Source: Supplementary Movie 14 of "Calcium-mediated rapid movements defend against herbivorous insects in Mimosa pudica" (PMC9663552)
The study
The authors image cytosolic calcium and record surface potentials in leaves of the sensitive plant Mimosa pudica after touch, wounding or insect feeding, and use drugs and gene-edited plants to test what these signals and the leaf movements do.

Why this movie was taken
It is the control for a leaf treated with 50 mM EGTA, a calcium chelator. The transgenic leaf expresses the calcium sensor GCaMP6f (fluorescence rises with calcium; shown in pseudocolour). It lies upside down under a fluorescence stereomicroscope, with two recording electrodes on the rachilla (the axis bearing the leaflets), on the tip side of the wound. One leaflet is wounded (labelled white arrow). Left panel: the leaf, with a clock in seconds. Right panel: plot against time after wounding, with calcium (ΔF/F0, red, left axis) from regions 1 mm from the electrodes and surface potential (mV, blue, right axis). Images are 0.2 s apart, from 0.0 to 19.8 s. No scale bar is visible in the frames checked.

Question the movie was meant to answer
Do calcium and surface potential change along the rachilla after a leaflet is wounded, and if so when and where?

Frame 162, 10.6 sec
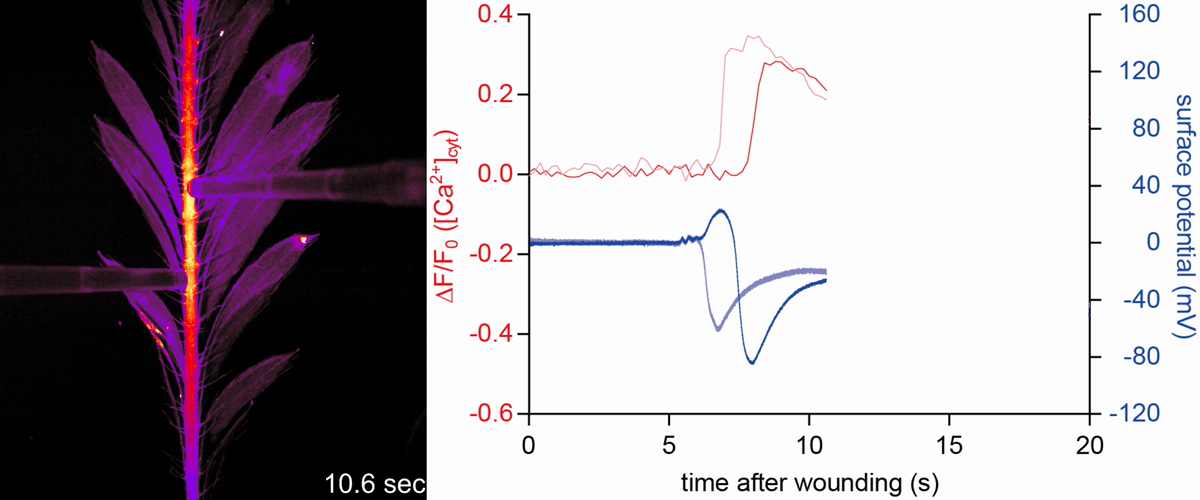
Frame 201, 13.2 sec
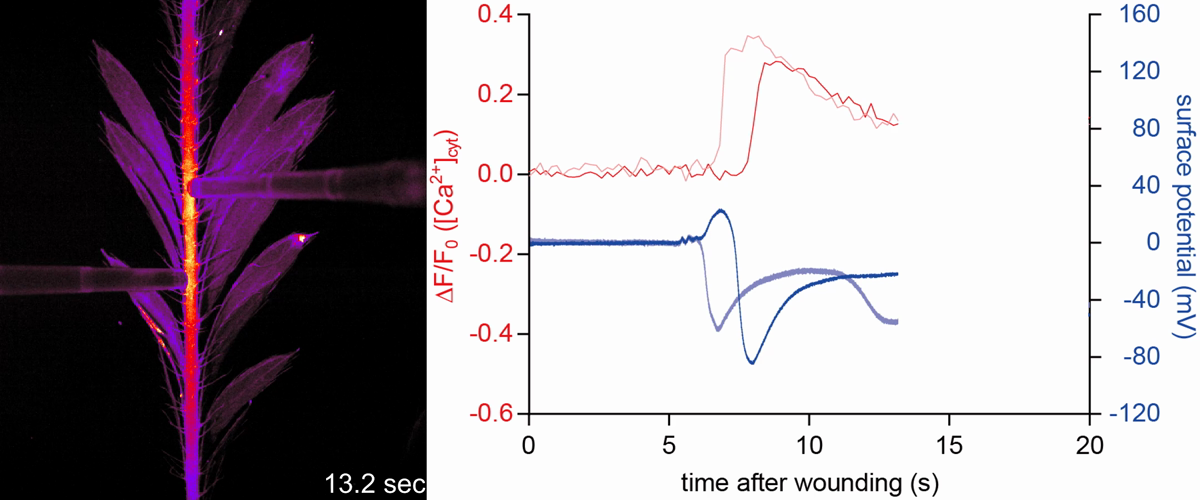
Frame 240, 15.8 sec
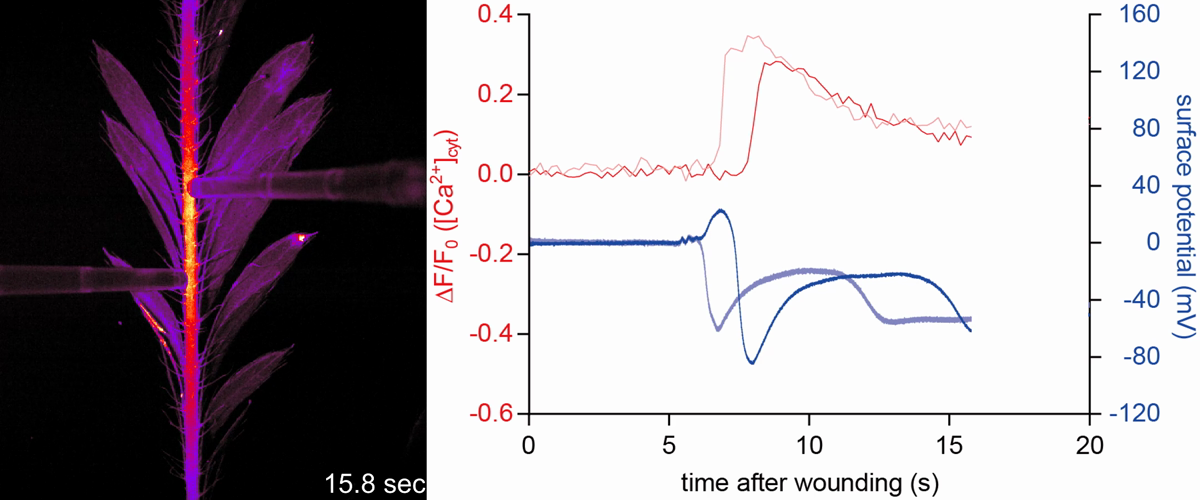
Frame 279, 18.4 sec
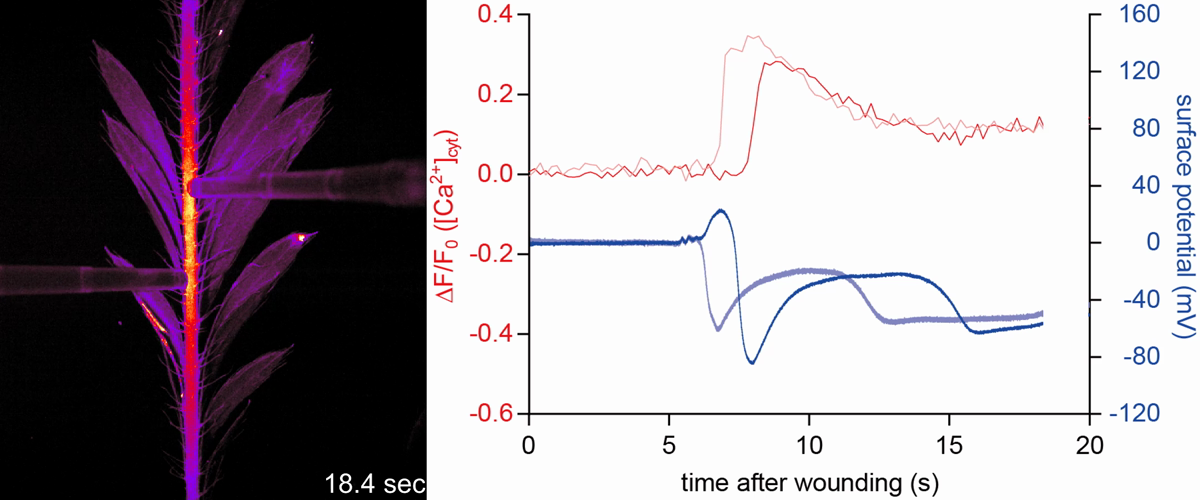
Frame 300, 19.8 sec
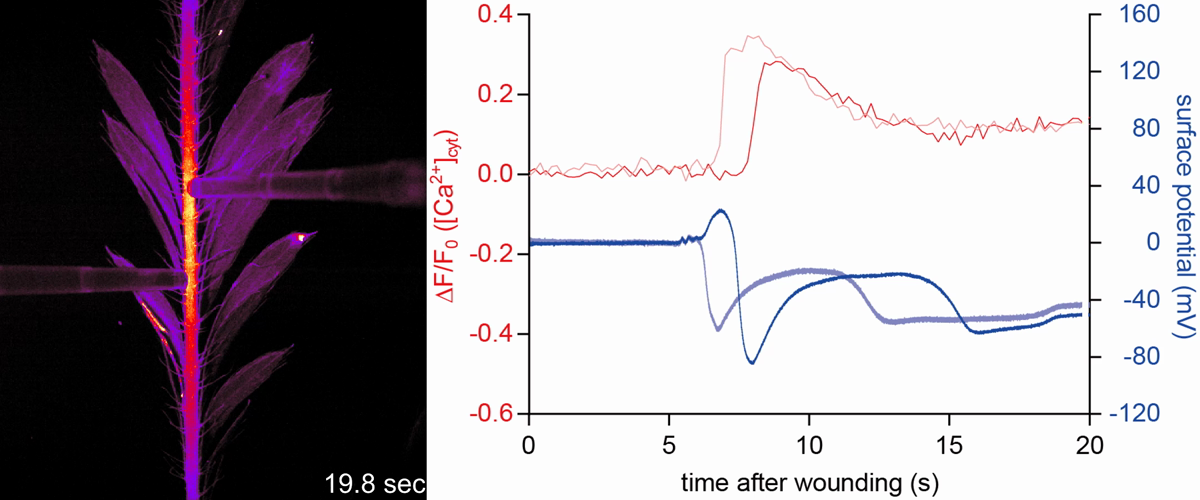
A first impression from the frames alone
A second, slower tipward wave: a second potential fall with a faint calcium re-rise. Seen: the nearer site's potential falls again from about 11 s and the farther site's from about 13.5 s, roughly 3 s apart against 1.2 s for the first falls. GCaMP6f turns from dimming to slight rebrightening in the same order, at about a third of the first front's speed, and continues beyond the farther electrode. The growing lag argues against a fixed local after-phase. The wave enters tissue that is still partly depolarised (about -22 mV) with calcium still raised. Established: a variation potential can follow an action potential after cutting, and plant action potentials have refractory periods. Inference: this is a wound-type variation potential with its own weak calcium wave, not a second action potential. It may carry damage-specific information after the folding command has already been given.

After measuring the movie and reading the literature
Slower second wound signal is already reported
After a Mimosa leaflet is cut, a fast electrical and calcium signal is followed by a slower one along the same axis; this is real, but the source paper already plots it and names it the variation potential with a second calcium peak.

When a Mimosa leaflet is cut, a fast signal runs along the axis and the leaflets fold. The first reader noticed that in this control leaf a slower signal follows. It does, but part of the description goes too far. Over the whole tipward stretch only 17 of 42 bands show a calcium re-rise, the growth of its lag is not significant there, and the plotted near-site trace barely re-rises and turns later than the far one. The stretch next to the wounded leaflet is therefore unconfirmed.

What is seen is this. The surface potential falls a second time, with half-falls at 12.0 and 15.1 s, a 3.1 s lag against about 1.2 s for the first falls. From between the electrodes outward, the calcium turning point moves tipward at 0.42 of the first front's speed (bootstrap 0.40-0.48), in rows chosen after seeing the kymograph. Saturation, light drift and sideways movement do not explain it.

The second fall arrives later at the farther electrode, with a longer lag than the first, in 5 of 5 untreated wounded leaves, and the calcium turn is ordered away from the wound in 5 of 5; calcium lag growth over unselected rows is significant in 3 of 5. In the three leaves filmed for 60 s the later calcium rise matches the first peak in size, so the 'weak' wave here reflects a film that ends at 20 s. In one EGTA leaf both signals are absent, which says nothing specific about the second.

The best explanation is a variation potential accompanied by calcium. The paper's touch example lacks it, and its immotile mutants keep the second fall, so leaf movement is not needed for it. The carrier, the channels and any damage-specific message are untested here.

This is not new. The source paper describes bimodal calcium and electrical signals, names the peaks action potential and variation potential, and plots this recording in Supplementary Fig. 6f, with others in Fig. 2j and Supplementary Figs. 4b and 5e, f. The electrical sequence after cutting Mimosa is known elsewhere, as are variation potentials near 1 mm/s. The remainder is the second front's speed, which the paper's table omits: 0.10-0.48 of the first in five leaves. Consistent slowing with distance was not found (2 of 5).

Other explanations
(1) Second action potential: about 3%. Against: slow sustained fall, absent in the touch example, varying speed ratio. Untested: refractory period.
(2) Fixed local after-phase of the first signal: about 1%. Against: electrical lag longer than the first in 5 of 5. For: calcium lag growth not significant over unselected rows in Movies 14 and 13, both cut off at 20 s.
(3) Movement, focus or light artefact: about 1%. Against: rachilla shift under 1 px, electrode background falling meanwhile, and the second electrical fall persists in immotile mutants (no calcium shown there). For: no calcium-insensitive fluorophore was used; bumps common to both electrodes in Movies 8, 9 and 10 may be movement artefacts, but they do not travel.
(4) The second wave itself needs calcium: cannot tell; EGTA and La3+ abolish the first wave too.

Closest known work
Nearest: PMC9663552 (source, opened): same second peak, named VP, with calcium, both directions. Left over: speed of the second front.
PMC10198565 (opened, passages): Mimosa leaf cutting gives AP then VP, often tens of seconds apart; petiole, no calcium imaging.
PMC7284940 (opened, passages): review; Mimosa VP follows wounding, slower than the AP, thought xylem-linked (Houwink).
PMC5601289 (opened, passages): VPs travel about 1 mm/s and slow with distance; xylem mass-flow model, no Mimosa calcium.
PMC6872641, PMC7919029: search listing only, not opened.

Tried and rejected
Consistent slowing within the second wave: found in 2 of 5, rejected. Calcium lag growth over unselected rows: 3 of 5. Order of calcium turn and voltage fall: undecidable, as ROIs lie 1 mm from electrodes. Standard Fire lookup table did not fit; a monotone red+green scale was used, so kymograph amplitudes are not calibrated dF/F0. Failed automatic timings not used: pale-trace first falls where lines cross, pale second falls of Movies 8 and 9 in a check (redone in a check: 33.1 and 29.5 s), and the dark trace of Movie 9 in a check. Not testable here: calcium-insensitive fluorophore, three or more electrodes, channel mutants, harmless-stimulus movie with electrodes (only Fig. 2i exists).

